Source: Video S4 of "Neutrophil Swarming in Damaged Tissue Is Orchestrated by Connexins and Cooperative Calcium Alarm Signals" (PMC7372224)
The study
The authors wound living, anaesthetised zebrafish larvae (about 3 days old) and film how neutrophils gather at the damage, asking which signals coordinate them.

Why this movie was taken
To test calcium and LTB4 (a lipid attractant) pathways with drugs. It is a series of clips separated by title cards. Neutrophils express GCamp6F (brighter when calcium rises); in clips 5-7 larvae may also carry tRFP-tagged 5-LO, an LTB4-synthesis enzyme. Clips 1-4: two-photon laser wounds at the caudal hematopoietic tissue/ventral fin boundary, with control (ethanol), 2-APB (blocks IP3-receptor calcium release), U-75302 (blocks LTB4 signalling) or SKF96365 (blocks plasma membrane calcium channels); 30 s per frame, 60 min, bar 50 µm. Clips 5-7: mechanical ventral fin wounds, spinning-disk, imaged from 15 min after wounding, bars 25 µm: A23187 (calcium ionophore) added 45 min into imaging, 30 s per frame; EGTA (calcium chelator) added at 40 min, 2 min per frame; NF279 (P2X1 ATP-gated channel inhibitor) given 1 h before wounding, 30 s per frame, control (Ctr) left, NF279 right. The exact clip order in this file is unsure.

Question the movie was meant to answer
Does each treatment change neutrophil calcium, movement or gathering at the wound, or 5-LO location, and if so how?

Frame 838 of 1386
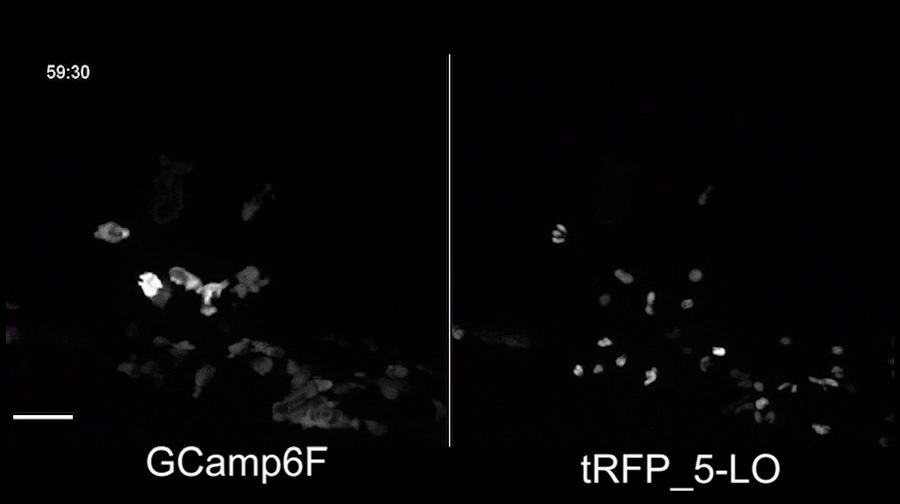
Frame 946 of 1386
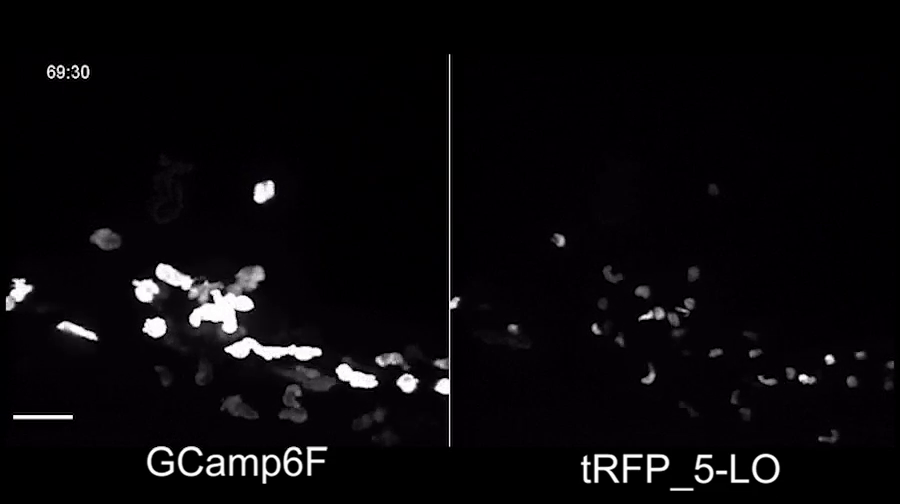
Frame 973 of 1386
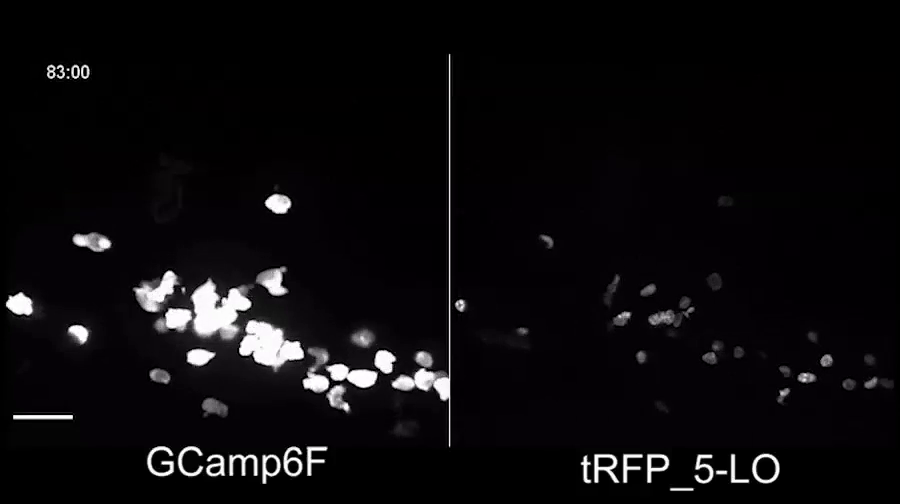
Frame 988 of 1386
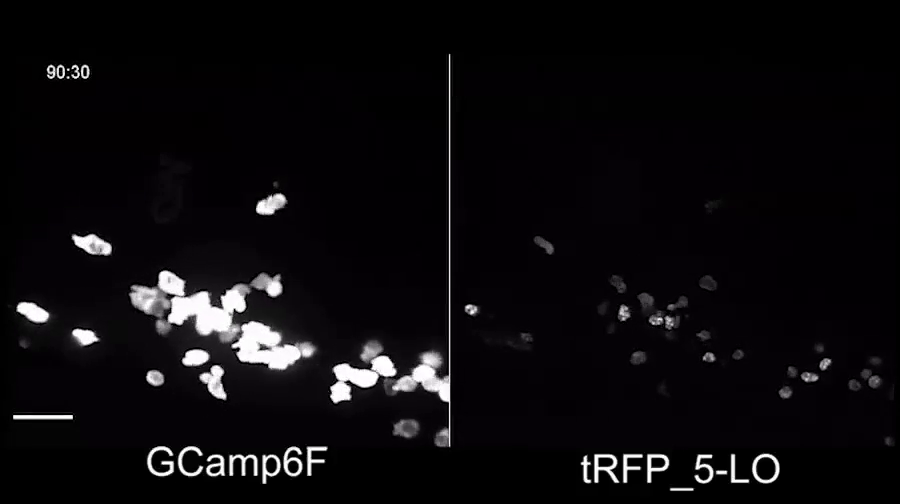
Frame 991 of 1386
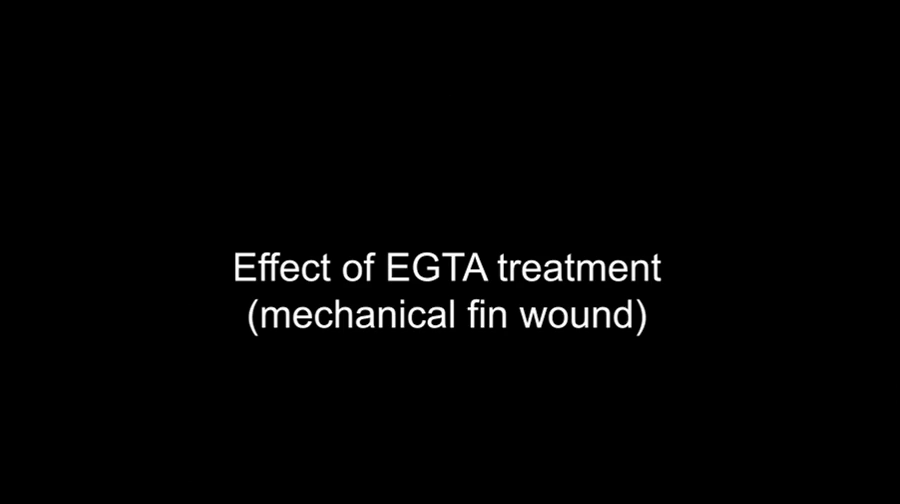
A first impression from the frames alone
One ionophore-exposed neutrophil loses calcium while its neighbours switch on, then recovers late. Seen: the outermost GCamp6F body is moderately bright at 59:30, dim from about 62:30 to 69:30 while the fin group, the other distal fin cell and the niche-border file become intensely bright, and bright again by 83:00-90:30. Known: A23187 carries calcium across membranes without needing receptors, so exposed cells should rise together. Inference: slow drug entry from the fin does not easily explain why a cell far out in the fin falls as cells nearer the niche rise. This cell may have strong calcium extrusion, or be refractory after its earlier calcium-high episode and the apparent joining with another cell. If so, part of the later wave may be relayed between cells rather than caused directly by the drug. Focus change or probe loss remains possible.

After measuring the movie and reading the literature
Late-responding wound neutrophil was already flickering
After a calcium-carrying drug was added to one wounded zebrafish larva, one neutrophil near the cut dimmed and brightened late while many neighbours switched on, but calcium flickers were already present before the drug and several other cells were also slow.

What causes the delay cannot be tested here: one cell, one larva, no dye showing drug arrival, no receptor block, and no ionophore clip in the 3 other movies opened.

Calcium ionophore should raise calcium in every neutrophil it reaches. The first reader saw one fin cell dim while neighbours lit up, then recover late. That is real. Its GCaMP mean falls from 86 at 59:30 to 40 at 61:30, stays mostly near 50 to 67:30, reaches about 100 by 77-80 min and 199 at 86:00. The other isolated distal cell climbs smoothly from 22 to 189 over 58:30-69:30. The cell's red 5-LO signal is flat from 59:30 to 61:30, so that fall is not focus or probe loss. The red total does step at other times, so I claim this only for that interval. The cell is not the outermost; the early riser is.

The refractory reading is not supported. The decline began by 46-49 min, from 168 at drug addition to 42 at 56:30. Brief upticks followed at 57:30, 59:30 and 64:00; the last doubled the signal for one acquisition with 5-LO flat. The round body at the same site had flashed twice before the drug, near 23:30 and 34:00. The reader's start, 59:30, is one such uptick. Nor was lateness unique: 7 of 27 sampled nuclei were still low at 77:00, although they were not tracked or corrected for expression. Against this, the cell was third lowest of 23 at 83:00.

A contact at 40:00 leaves cell number unresolved: area nearly doubles but 5-LO does not.

I favour ordinary flickering followed by a slow, uneven drug response, about 65%. The flicker and late rise are seen; wound origin and uneven loading are inferred. Relay between cells remains possible and is the paper's theme, but of two isolated cells one rose early and one late. Unusual extrusion is untested.

The paper, opened and nearest known, reports the wave as averages, clustering cells first and distant cells later, with fluctuations in migrating cells. Figure 4A shows this larva, with the cell bright at the end and unmarked for 5-LO translocation. Its ionophore-addition panel resembles the movie near 22-24 min rather than 45:00, so exact delays need caution. The Figure S3 legend does not include A23187. Wound-associated calcium transients are known in macrophages and, as cited there, neutrophils. What remains new is one late single-cell trace, of low interest.

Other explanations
These overlap, so they need not sum with the above.
Relay from neighbours, with A left out because it is isolated: 20%. Against: B is equally isolated yet rose early (1 of 2 isolated cells each way). Not tested by block.
Strong extrusion: 10%. The 64:00 flash decays within 30 s, as an ordinary transient could; untested.
Refractory after its earlier episode: 8%. A more than doubled at 64:00, so it could still flux; and fin groups bright before the drug brightened again. But a flux of intermediate size does not exclude partial refractoriness.
Focus or probe loss: under 5% for 59:30-61:30; not excluded elsewhere, since 5-LO sum steps at 56:30, 59:00 and 63:00.
Two-cell overlap: may contribute to the 40-45 min values (15%). Area went from about 330 to about 600 at 40:00 while 5-LO sum did not rise (29,023 to 22,857-25,999), so cell number is unresolved.
Dying cell: under 5%; the paper uses GCaMP loss then PI uptake as its sign of death, but A later changes shape, moves and brightens; no PI here.

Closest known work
PMC7372224, opened: nearest; same larva, staggered population rise and calcium fluctuations in migrating cells. What is left: the single-cell trace of one late cell.
PMC13206805, opened (passages): repetitive calcium transients in zebrafish macrophages near wounds, and a second-hand summary of neutrophil fluxes within about 50 um of a wound (Beerman 2015, itself not found or opened); different cell, no ionophore.
PMC12354650, abstract only: calcium oscillation in neutrophil-like HL60 cells in vitro.
PMC11201259, abstract only: ATP, LTB4 and calcium flux in human neutrophils.
Searches on single-cell ionophore lag gave no direct match.

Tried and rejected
Focus or probe loss rejected for the 59:30-61:30 fall using 5-LO. Held frames and title cards handled using printed times. Uniqueness of lateness not upheld in the nucleus census (channel offset by cross-correlation). Automatic tracking of the drug-free fin clip gave only 6 tracks, mostly static, and is not used as a negative. The backward tracker jumped to a neighbour at frame 739 and was replaced by a fixed disc with pictures. Apparent smaller area at 55:00-56:30 is partly threshold loss. One read reached an unrelated paper.

